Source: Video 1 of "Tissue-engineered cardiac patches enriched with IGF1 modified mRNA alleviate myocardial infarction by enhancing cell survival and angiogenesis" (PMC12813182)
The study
The authors differentiate human induced pluripotent stem cells (reprogrammed from cord blood cells) into cardiac progenitors and cardiomyocytes by modulating Wnt signalling with small molecules. They seed day-6 progenitors on electrospun PLCL/gelatin membranes to make patches, transfect these with modified mRNA encoding IGF1, and test them in a rat model of myocardial infarction.

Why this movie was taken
It is part of the basic characterisation of the differentiated cells. It is a single-panel, transmitted-light microscope view of a dense cell layer, with no visible fluorescent marker; the blue-grey colour does not report a label. If it is Video 1, the cells are iPSC-derived cardiomyocytes, with no IGF1 treatment described. The differentiation day, frame interval, playback speed and scale are not given.

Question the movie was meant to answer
What motion, if any, do the differentiated cells show in culture, and how is it distributed over the field and over time?

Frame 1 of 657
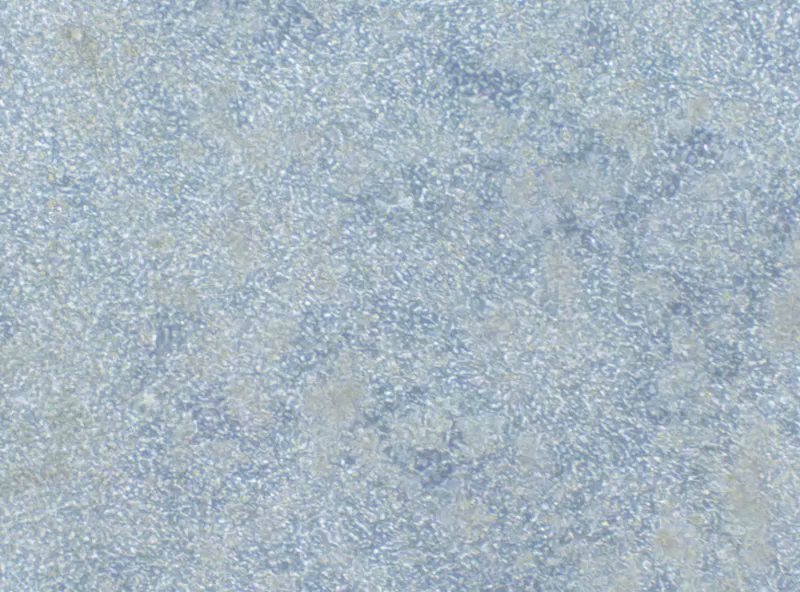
The differentiated cells have grown into a continuous sheet with no obvious bare substrate, the packing that would let cardiomyocytes pull on one another and pass current between neighbours. If this is the cardiomyocyte culture, the cells were made by switching Wnt signalling on and then off, which steers iPSCs through mesoderm to a cardiac fate. In such cells, known from other work, spontaneous depolarisation opens L-type calcium channels, calcium released from the sarcoplasmic reticulum adds to the rise, and calcium binding to troponin lets myosin pull on actin; SERCA and the sodium-calcium exchanger then clear the calcium and the cell relaxes. Gap junctions carry the depolarisation onward, so a well-coupled sheet beats as one, while poorly coupled islands keep their own rhythm.

The contrast here is refraction at cell edges, so it identifies no cell type. The layer is uneven: hazy, poorly resolved patches are probably cells piled several deep, and between them lie areas where small, bright-edged cells are more distinct. Non-myocytes may be mixed in. One still cannot show whether the sheet is contracted, relaxed or quiescent; the test is whether cell edges shift and return repeatedly, and whether distant regions do so together.

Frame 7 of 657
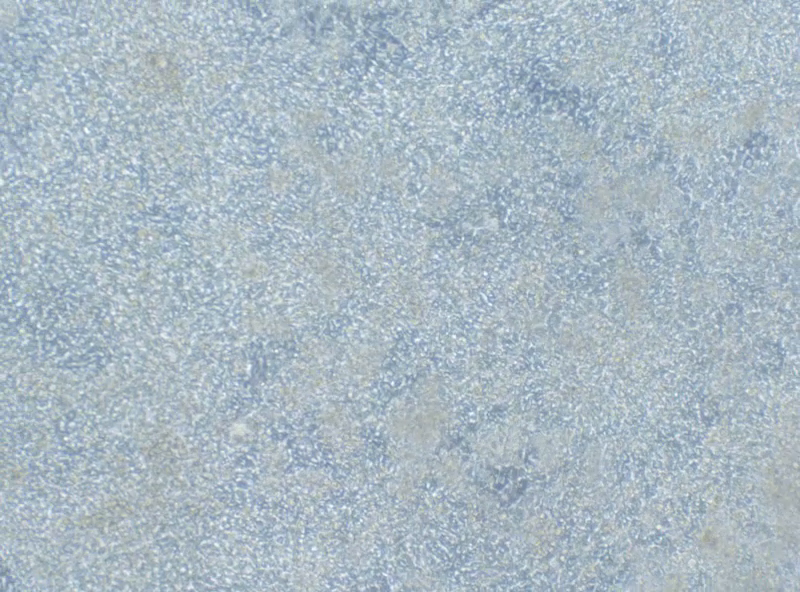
The sheet is probably shortening within itself, as expected if cross-bridges in coupled cardiomyocytes pull on their neighbours. At first the landmarks all move right and down together, by about 8% of the field width, with spacing almost unchanged. A moving dish could do that, but so could contracting tissue beyond the right edge towing the whole layer, so this part is undecided. By frame 7 they have separated. The left-hand and central cells are still travelling, while those on the right have almost stopped and turned upward. A rigid shift cannot bring cells closer, so this part points to tissue strain: the right third is already about 12% shorter along the left–right axis, the left third only about 3%.

Just before this the left tissue is about 1% longer than at the start, as if the right were stretching it. An earlier contraction on the right, with the left cells towed at first, would explain the order, but displacement alone cannot separate puller from pulled. No return is visible yet, so a beat, with calcium clearance and relaxation, remains unproven.

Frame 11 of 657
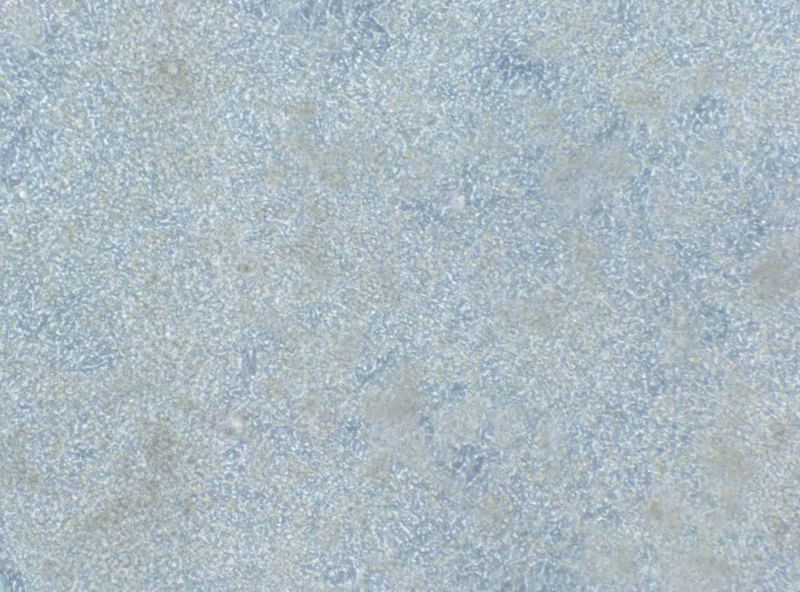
The sheet keeps contracting, and the shortening is now field-wide, as expected when calcium-activated cross-bridges are engaged in many mechanically linked cells. Cells on the left first move right while those on the right move left, bringing the total shortening to about 17%; tissue enters from both edges. Vertical spacing changes by only about 1%, so a simple change of magnification or a dish shift does not explain the strain; aligned force or anchorage probably gives it a preferred axis. The right side also rises relative to the left, so the layer shears or tilts as it shortens.

The shortening is fastest at first, then slows, as a twitch does near its peak. Most of it now happens on the left, which goes from about 3% to 15% shorter, while the right adds only a few percent and is nearly at its limit. The left cells are therefore probably contracting too rather than only being towed, a few frames after the right. Over the later part the whole field also moves left, the right side farthest. A delayed activation wave would give this order, but passive transmission through the sheet remains possible. Relaxation has not yet appeared.

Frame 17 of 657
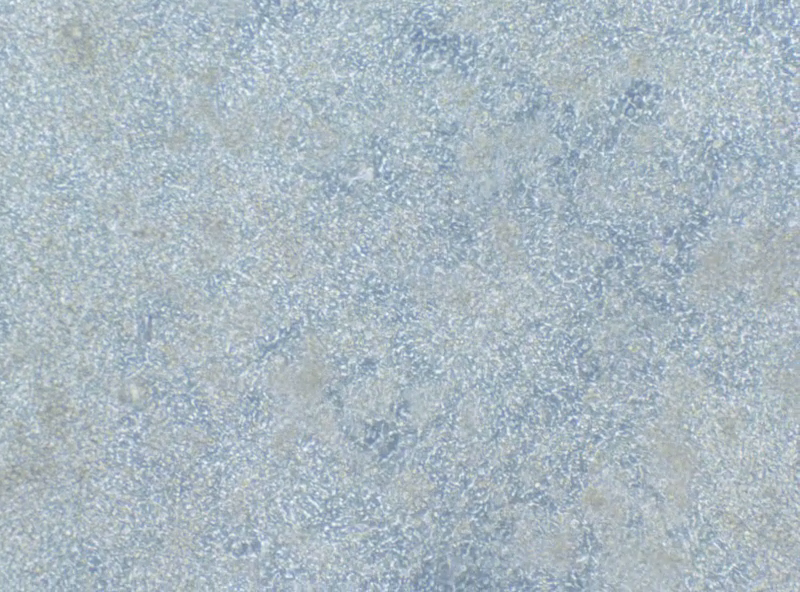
The sheet is lengthening again along the axis on which it shortened, the first sign of relaxation. Shortening peaks on the right at about frame 11 and on the left about two frames later. Around this peak the whole layer sweeps left and up with little change in internal spacing; tissue contracting beyond the left edge could tow it this way, although dish movement is not excluded. Then cells on the left keep moving while those on the right slow, and the field regains about 7% of its length. The right leads: by frame 17 it is about 8% short, the left still nearly 11%. Vertical spacing barely changes, and the right side stays raised.

Cell borders blur on the right, then on the left, as each side reaches its shortest, and sharpen again as it lengthens. The layer moves just as fast at other moments while staying sharp, so reversible thickening or a focus shift is more likely than motion blur.

If these are cardiomyocytes, SERCA and the sodium–calcium exchanger would be clearing calcium, cross-bridges detaching, and elastic elements restoring length. A beat needs the cycle to repeat.

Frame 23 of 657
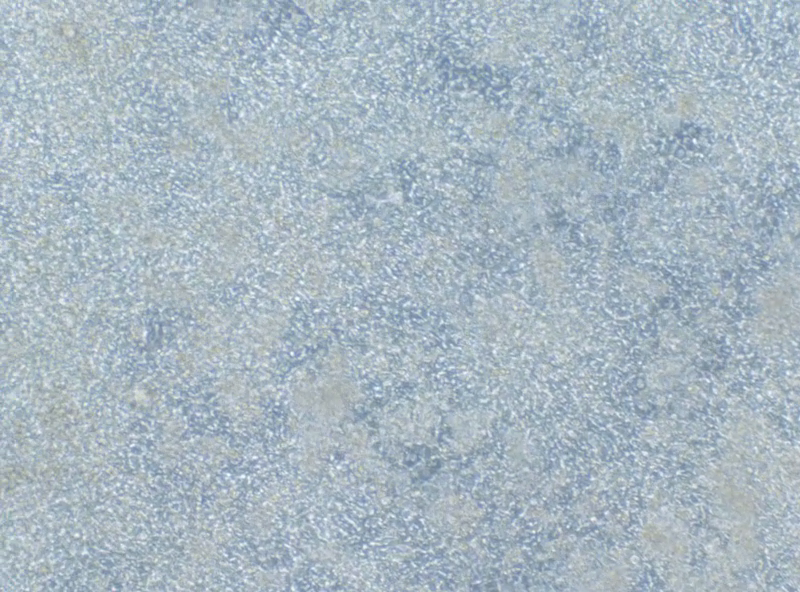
The sheet finishes lengthening and returns to its starting length, as relaxing cardiomyocytes should once cross-bridges detach and elastic elements recoil. At first cells on the left move outward while those on the right have stopped or begin to move the other way, so the layer stretches with little net travel. The whole layer then moves right, and its right half also drops back from its raised position. The field gains about 9% along its main axis and slows as it nears full length, while vertical spacing changes by less than 1%.

At frame 23 spacing is within about half a percent of frame 1, and landmarks lie within about 1.5% of the field width of where they began. The lengthening therefore cancels the earlier shortening without overshooting it. The right half turns back before the left, the same order as in shortening. The growing rightward travel at nearly full length resembles the opening of the movie, so another cycle may be starting. Towing by cells beyond the field or dish motion could both cause this travel, but neither is needed to explain the recovered length. A second shortening is still needed to establish a beat.

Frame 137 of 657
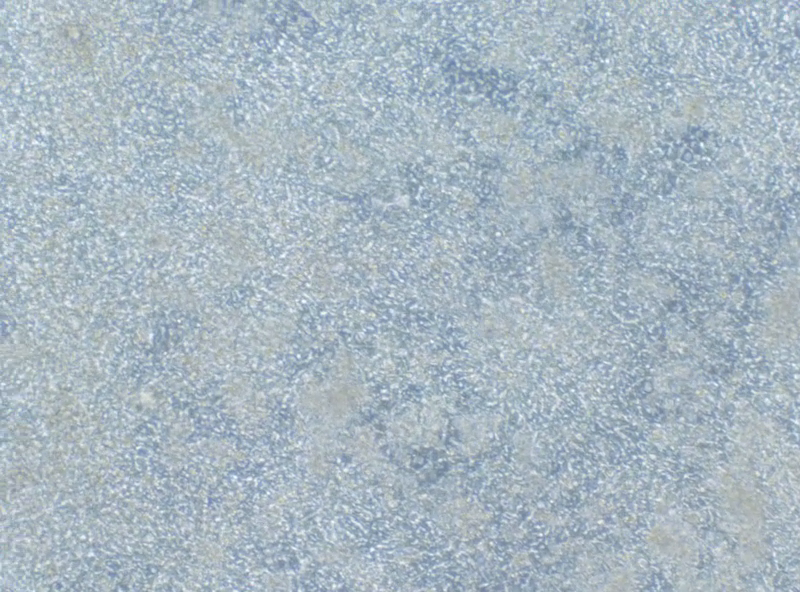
The sheet is now best read as beating rhythmically, with the excitation–contraction cycle described earlier repeating. Five more shortenings have occurred, about 22.7 frames apart with almost no variation. In the latest cycle the field shortens by about 17% along its preferred axis over roughly eight and a half frames, then lengthens over about fourteen, while perpendicular spacing barely changes. Cells on the right shorten first and re-extend first; half-shortening sweeps smoothly from right to left, taking nearly three frames to cross about half the field. Contraction therefore probably spreads right to left through gap junctions, with mechanical pulling adding to the displacement. The lag, and strain larger than one frame's travel, are too large for camera readout alone.

The bulk shifts to and fro recur at the same phase of every beat, so they belong to the tissue rather than to a bumped dish. The cells end nearly where they were at frame 23, with the same neighbours and spacing, so the tissue recovers rather than creeping or tearing. Motion alone cannot show calcium or locate a pacemaker.

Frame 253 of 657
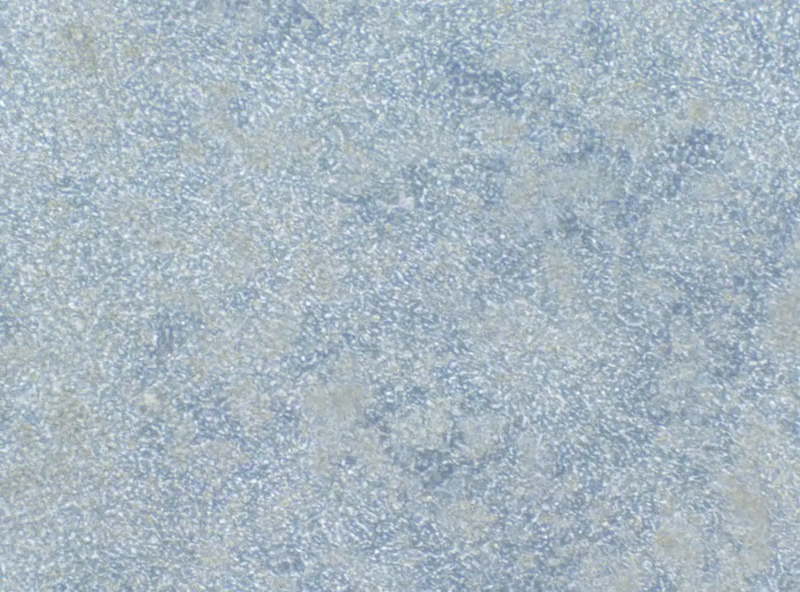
The sheet is still beating steadily, with no sign of fatigue, tearing or remodelling: five more beats come 22.7–22.8 frames apart, and the same cells sit in nearly the same places as at frame 137, with spacing matching within about 1%. Its latest contraction shortens it by about 17% over roughly eight frames, as before, followed by a slower re-lengthening. Calcium release and clearance are therefore probably keeping pace from beat to beat.

The right half again shortens while the left is still long, and re-extends first, which supports repeatable right-to-left activation, though passive pulling could contribute to the lag. Cells on the far right also swing upward relative to the centre, then return, so my earlier single-axis description was too simple; local fibre direction or anchorage probably bends the pull.

While shortened, some borders blur and thick patches at lower left darken, then both recover, suggesting reversible thickening or a focus shift. One image is held in the recording at frames 247–249, so the apparent brief halt late in relaxation is not a pause in the tissue.

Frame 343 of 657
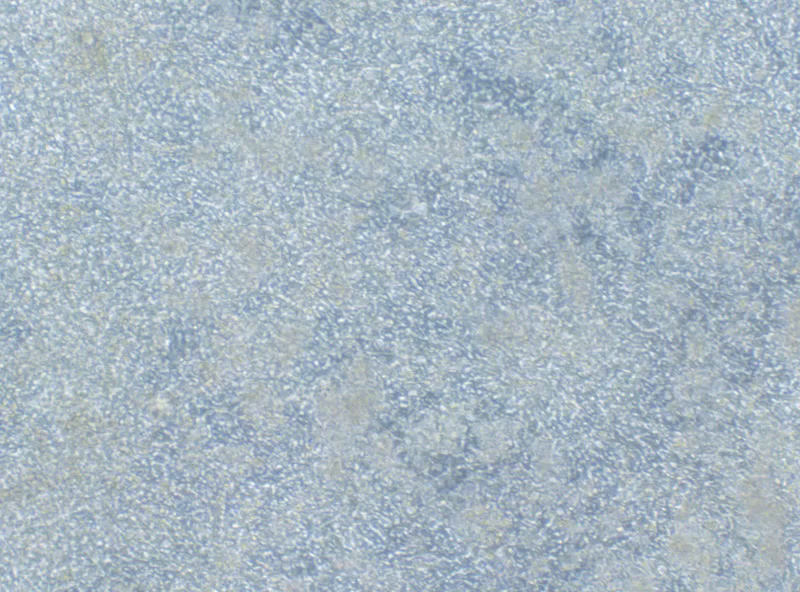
The sheet is still beating at an unchanged pace and amplitude, so the cells are probably firing regularly by themselves. Immature iPSC-derived cardiomyocytes are known to do this: inward-rectifier potassium current is scarce and HCN channels are abundant, so the resting potential is unstable [PMC6990378]. The latest cycle shortens the sheet by about 17% in eight frames, then lengthens it more slowly. Spacing again matches frame 253 within about 1%, with no cells visibly lost or rearranged, so adhesion appears to withstand the repeated load. Beats come 22.8 frames apart; a jump between frames 261 and 263 only makes up for the image held earlier, so one short interval there is not an early beat.

The right side both shortens and re-extends before the left. At half-shortening the lag is nearly three frames across about half the field, and the lower cells lead the upper ones by slightly less than one frame. The wave of shortening therefore enters from the lower right and heads toward the upper left, which fits spreading activation better than faster relaxation on the right alone. The right side also swings upward and returns, while vertical spacing stays nearly constant; uneven anchorage or fibre direction probably shears the sheet.

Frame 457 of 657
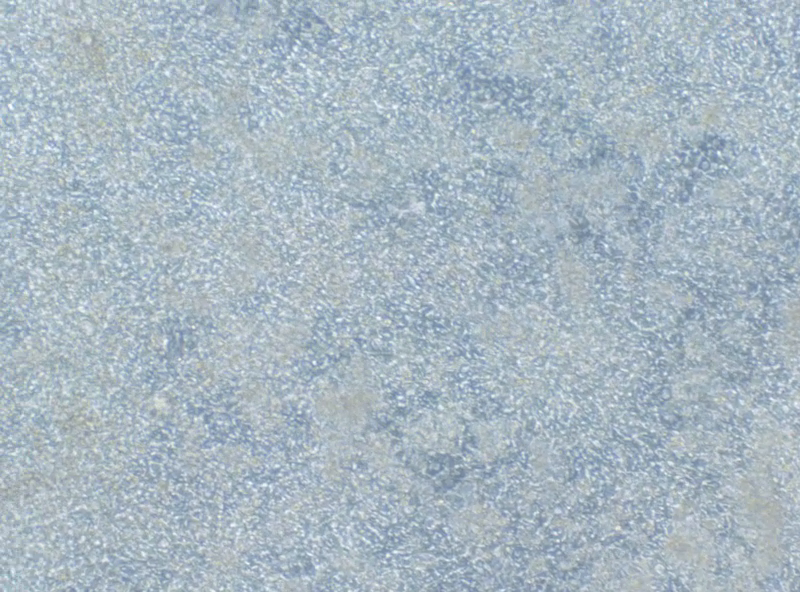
The sheet keeps its rhythm, and its shortening is shared fairly evenly but not at the same moment. Five more beats, 22.7–22.9 frames apart, fill this interval, and the same cells sit almost exactly where they were at frame 343, with no visible creep, tearing or arrhythmia. Pacemaking and calcium recovery therefore probably remain steady, although no drug or electrical recording tests this.

In the latest beat both the left and the right thirds shorten by about 16–17%. Smaller regions range from roughly 13% to 20% in a patchy pattern, with strong patches at the upper right and below the centre, so local myocyte content, fibre direction or anchorage may differ. The order is clear: the right reaches half-shortening nearly three frames before the left, peaks about two frames earlier, and regains its length first. Just before its own turn, the left tissue is 1–2% longer than at rest, so the contracting right probably stretches it through cell junctions and matrix.

The same order in onset, peak and recovery favours a right-to-left wave over earlier relaxation on the right. In other iPSC-cardiomyocyte sheets, however, the order of contraction did not always follow electrical spread [PMC7511828], so motion cannot settle the electrical path.

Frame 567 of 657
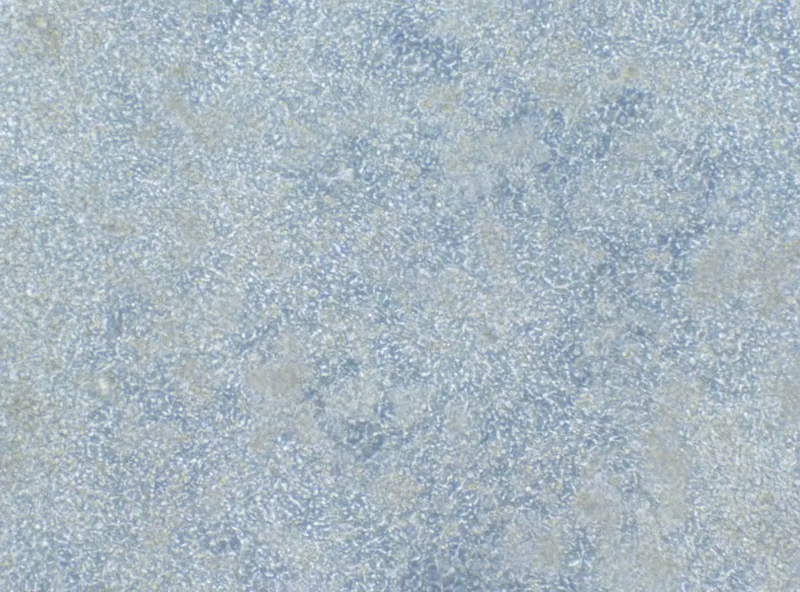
The sheet is still beating, now very slightly more slowly, and much of its motion is probably tissue beyond the field towing the cells in view. Four beats after frame 457, near frame 549, the same cells lie almost exactly where they were, giving a period near 22.9 frames without creep or rearrangement. The latest interval is longer, about 23.5 frames, and that beat is slightly larger: travel across the field grows and shortening rises from about 17% to 17.4%. At frame 567 the cells lie up and left because the beat is at a later phase.

While the field is long, it travels right and down by over a tenth of its width, with spacing changing only a few percent. It then shortens quickly, with left and right cells briefly converging, and moves back left and up, still shortening at first and then lengthening.

Contraction outside the field, first to the lower right and later to the upper left, could explain this shift. It lies along the same line as the wave of shortening, which supports that reading, but elastic recoil could also produce the return. Travel this large suggests the sheet is only loosely held to its substrate. Blurred borders again recover, consistent with reversible thickening.

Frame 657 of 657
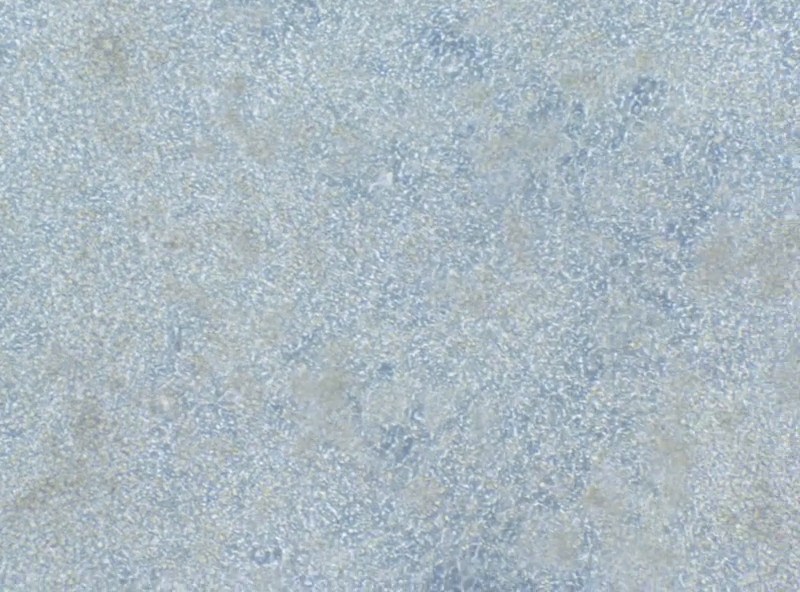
The sheet ends the movie still beating, after a short run of slower and larger beats. Shortening peaks at about frames 559, 583, 607 and 630.5, so the intervals are roughly 24.3, 23.8 and 23.3 frames, and the last cycle takes about 23. As the pace drops, peak shortening rises from about 17% to nearly 18%, and the cells swing about a fifth farther across the field; both shrink again as the pace recovers. Uneven frame timing could stretch an interval but not enlarge a contraction, so the tissue itself probably slowed. A longer gap would give calcium stores more time to refill, and iPSC-cardiomyocytes have been reported to contract more weakly at faster rates [PMC7511828], but the trigger is unknown.

In the last beat the field lengthens smoothly. Around frames 637–641 cells on the right turn back right and down first, as they have in every beat, and those on the left follow a frame or two later. Tissue contracting beyond the lower right edge could tow them this way. The right then shortens first and the left follows, each by about 17%. At frame 657 the right is already re-lengthening while the left is still short. This repeats the right-to-left wave, although a purely mechanical pull would look similar. The cells return to the same places between beats, without tearing.

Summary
The sheet behaves as a mechanically joined, self-beating tissue, as expected of iPSC-derived cardiomyocytes. Cells converge to their shortest spacing around frame 11, then re-lengthen to the starting length by frame 23. By frame 137 this proved to be a repeating beat. The movie holds 28 complete contractions and reaches a further one just before its end, 22.7–22.9 frames apart until about frame 536. Each shortens the field by about 17%, mainly along one axis, in about eight frames, then lengthens it over about fourteen. The whole layer also swings to and fro by about a sixth of the field width, locked to the beat. Landmarks nearly coincide at frames 1, 137 and 457, so the tissue recovers without creep or tearing. From about frame 536 the intervals stretch to 23.5, 24.3, 23.8 and 23.3 frames and the beats become slightly larger, then partly return; the movie ends at frame 657 with the sheet still shortened. In such cells, known from other work, calcium entry and release drive cross-bridge force, calcium clearance permits relaxation, and gap junctions spread excitation. None of these is visible here.

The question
The differentiated cells show sustained, rhythmic, field-wide contraction. The movie answers this clearly for motion and its timing, and only partly for which cells produce it. Frames 1, 137 and 457 show the recovered state, while frames 17 and 657 show the same landmarks closer together and the right side raised. All visible regions share one rhythm and shorten by similar amounts, about 13–20% locally in a patchy pattern. They do not do so together: shortening and recovery sweep from lower right to upper left in every beat, with a lag of nearly three frames across about half the field. Some motion is probably towing by cells beyond the field. One held image (frames 247–249) and a later catch-up jump are recording faults, not missed beats. Beats per minute, cell identity and purity cannot be determined from the frames, because time scale and markers are absent.

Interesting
First, the right leads the left at onset, peak and recovery, and the layer travels along the same line as this wave. I am confident of the order and moderately confident that it reflects excitation entering from the lower right, because mechanical pull could mimic it and in other iPSC-cardiomyocyte sheets contraction order did not always follow electrical spread [PMC7511828]. Voltage imaging with blebbistatin, which stops contraction, would separate the two; a gap-junction blocker would test coupling.

Second, the left tissue is stretched by 1–2% just before it shortens, probably by the contracting right. Whether this stretch alters its force is unknown. Traction-force mapping with local pacing from either side would test it, since reversing the wave should move the pre-stretch to the other side.

Third, the slower beats after frame 536 are also larger. Uneven frame timing cannot enlarge a contraction, so confidence that the tissue slowed is moderate; pacemaker variability or cooling under the microscope could be the cause. Timestamped, temperature-controlled recording with calcium imaging would decide.

